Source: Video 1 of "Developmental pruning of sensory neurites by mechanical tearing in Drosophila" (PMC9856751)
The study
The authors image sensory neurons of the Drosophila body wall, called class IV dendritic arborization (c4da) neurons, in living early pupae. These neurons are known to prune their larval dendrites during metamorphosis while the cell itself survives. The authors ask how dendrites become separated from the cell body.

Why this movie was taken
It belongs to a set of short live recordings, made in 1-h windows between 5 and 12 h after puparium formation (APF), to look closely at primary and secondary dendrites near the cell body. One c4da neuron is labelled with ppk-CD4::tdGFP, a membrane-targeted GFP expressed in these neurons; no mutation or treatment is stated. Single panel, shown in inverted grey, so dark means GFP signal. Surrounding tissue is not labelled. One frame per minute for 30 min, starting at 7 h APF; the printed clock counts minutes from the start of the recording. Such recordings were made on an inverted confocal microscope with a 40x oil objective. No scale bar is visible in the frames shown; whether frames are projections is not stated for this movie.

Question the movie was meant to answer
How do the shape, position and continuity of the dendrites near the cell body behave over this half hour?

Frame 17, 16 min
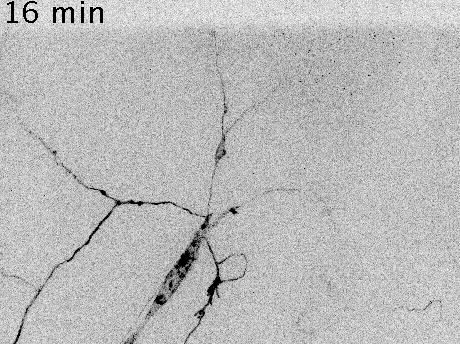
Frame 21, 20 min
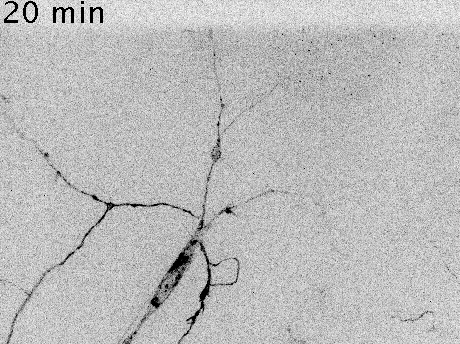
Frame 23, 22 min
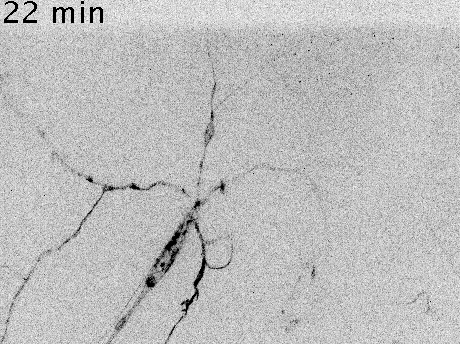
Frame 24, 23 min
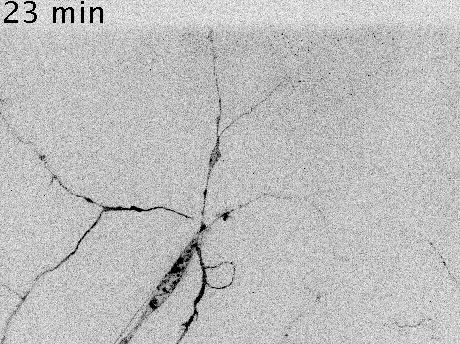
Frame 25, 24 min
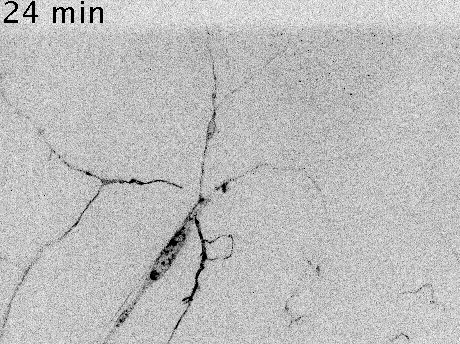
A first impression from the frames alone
Severing falls at the return of tissue swinging after a quiet spell: straightening, kinking with neck fading, then stretch and gap. Seen: the neuron swings at about 12-16 min, lies nearly still at 17-20 min, and moves again from 21-22 min. In the calm spell the fork dendrite is smooth and nearly straight. At 21 min it is kinked with a hooked tip near the junction, at 22 min the neck is barely above background, and at 23 min fork and junction are farther apart and a tapered tip ends short of the junction. Inference: reversal from taut to slack to stretched may damage a neck already weakened from inside, so buckling followed by pulling could matter more than peak displacement. Similar swings earlier broke nothing, so history or prior weakening must count. One event cannot show causation.

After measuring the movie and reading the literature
Dendrite link fades and parts as movement resumes
In one neuron, a dendrite's link to the cell body fades and is lost between about 21 and 23 minutes, as the tissue starts moving again, but the shortening of the link that a slack-then-stretch break would need was not measurable.

What could not be tested comes first. One break in one neuron, sampled once a minute in a flat image, cannot show cause, and none of the three other movies opened could be used to repeat it. No movie here carries a microtubule reporter or an acute block of movement.

Sensory neurons in the early fly pupa shed their larval dendrites. The authors show that the dendrites become fragile and break while moving tissue pulls on them. The first reader proposed that a taut, slack, then stretched sequence causes the break.

Most of the visible sequence is real. The cell body swings by about 23 px a minute at 12-16 min, rests at about 7 until 21 min, and swings again. The dendrite is straightest at 16-19 min, hooked at 21 min, and ends short of the junction by 23 min. Its weakest neck signal is 4.8 background SD at 21 min, 2.3 at 22 and 1.6 at 23, where background alone reaches 1.5. At 22 min it lies below all 20 intact frames, even when scaled to the neighbouring trunk.

The slack is what is missing. Fork-to-junction distance stays at 90-95 px from 17 to 22 min, with about 2 px error. The kink is not distinctive: 13 of 21 earlier frames were as bent as 21 min and 3 as bent as 22 min. Of two quiet-to-swing transitions, one was followed by a break. Large steps fill 16 of 30 intervals, so a break near a swing is expected often.

Several measurements count against a simple dismissal. The rise in distance at 22-23 min, 6.4 px, is the largest in the movie, though barely above an intact rise of 6.1. A hair-thin strand may still join the ends at 22 min. The soma step at 21-22 min is already above calm level. I also cannot claim that thinning came first, because the neck values at 20 and 21 min are ordinary for intact frames. In the paper's Fig. S3, two of five plotted examples show the distance falling shortly before severing.

The event itself is Fig. S2A-B of the paper, with the hooked tip at time zero. Two panels there look like the same frame, judged by eye. The nearest known work is the source paper; worm axons with spectrin defects buckle under movement. The event is therefore published; the added idea, that reversal matters, is neither shown nor excluded.

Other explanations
1. Slack-to-stretch reversal breaks the neck (the finding), about 15%. FOR: kink at 21-22 min, then the largest distance rise of the movie at 22-23 min, with a possible strand left at 22. In the paper's Fig. S3, 2 of 5 examples (E, F) show distance falling shortly before severing, so endpoints do approach at times. AGAINST: no measurable shortening at 21-22 min; 1 of 2 quiet-to-swing transitions was followed by a break (12-13 min was not); 3 of 21 earlier frames were as kinked without a break; 16 of 30 intervals have steps over 11 px, so nearness to a swing is weak evidence.
2. Steady pulling on a weakened neck, no role for slack, about 35% (a version of the best explanation). FOR: over 10% lengthening before severing in the paper's Fig. 2G. AGAINST: no rise in distance here before 22 min.
3. Local thinning does most of the work and movement is nearly incidental, about 30% (also a version of it). FOR: signal falls monotonically over 18-24 min. AGAINST: values at 20-21 min are not unusual; clear loss coincides with movement.
4. The hook is a consequence of the end coming loose, about 50% as the cause of the hook. FOR: visible gap about 8 px at 21 min and the authors' separation plot starts at the hook frame. AGAINST: faint bridging signal at 21-22 min.
5. Fading is focus only, about 10% for 21-22 min. FOR: upswing frames at 1, 4, 5, 13 min also dim to 3.3-4.4 SD. AGAINST: both control ratios fall below all 20 intact frames at 22 min, and the link stays lost.

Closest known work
Nearest: PMC9856751 (opened, the source). Same event; severing, snap-back, fragile dendrites, pulling by tissue movement. Left as new: only the untested idea that slack followed by stretch matters.
PMC5298879 (opened): C. elegans axons with spectrin defects buckle under movement-induced compression; it cites movement-dependent axon fracture. Same general idea; differs in organism, mutants and absence of developmental pruning.
PMC11267989 (opened, review): repeats mechanical tearing; nothing on reversal in the passages read.
PMC6952388 and PMC13159159 (abstracts only): axon breakage after lost epidermal attachment; microtubule damage by motor-driven buckling.

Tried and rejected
- My first reading, that the neck clearly thinned during the calm spell: rejected, because raw neck signal at 20 and 21 min is matched or undercut by 11 and 4 of 20 intact frames.
- Automatic tracks failed for the fork (15, 24 min), loop (after 16 min) and junction (24 min); replaced by hand-placed points with jitter.
- Kinking following vertical position: not significant (rho -0.22, p 0.33; detrended -0.39, p 0.08). Straightening is a gradual trend over 0-20 min (rho -0.76), not only a feature of the calm spell.
- Similar shorten-then-lengthen patterns (drop of at least 1.4 px, then rise of at least 6 px): one among intact frames, at 2-4 min, with no break.
- Repeated movie frames or gross brightness change: none seen.
- Fork-to-soma distance as strain: too noisy.

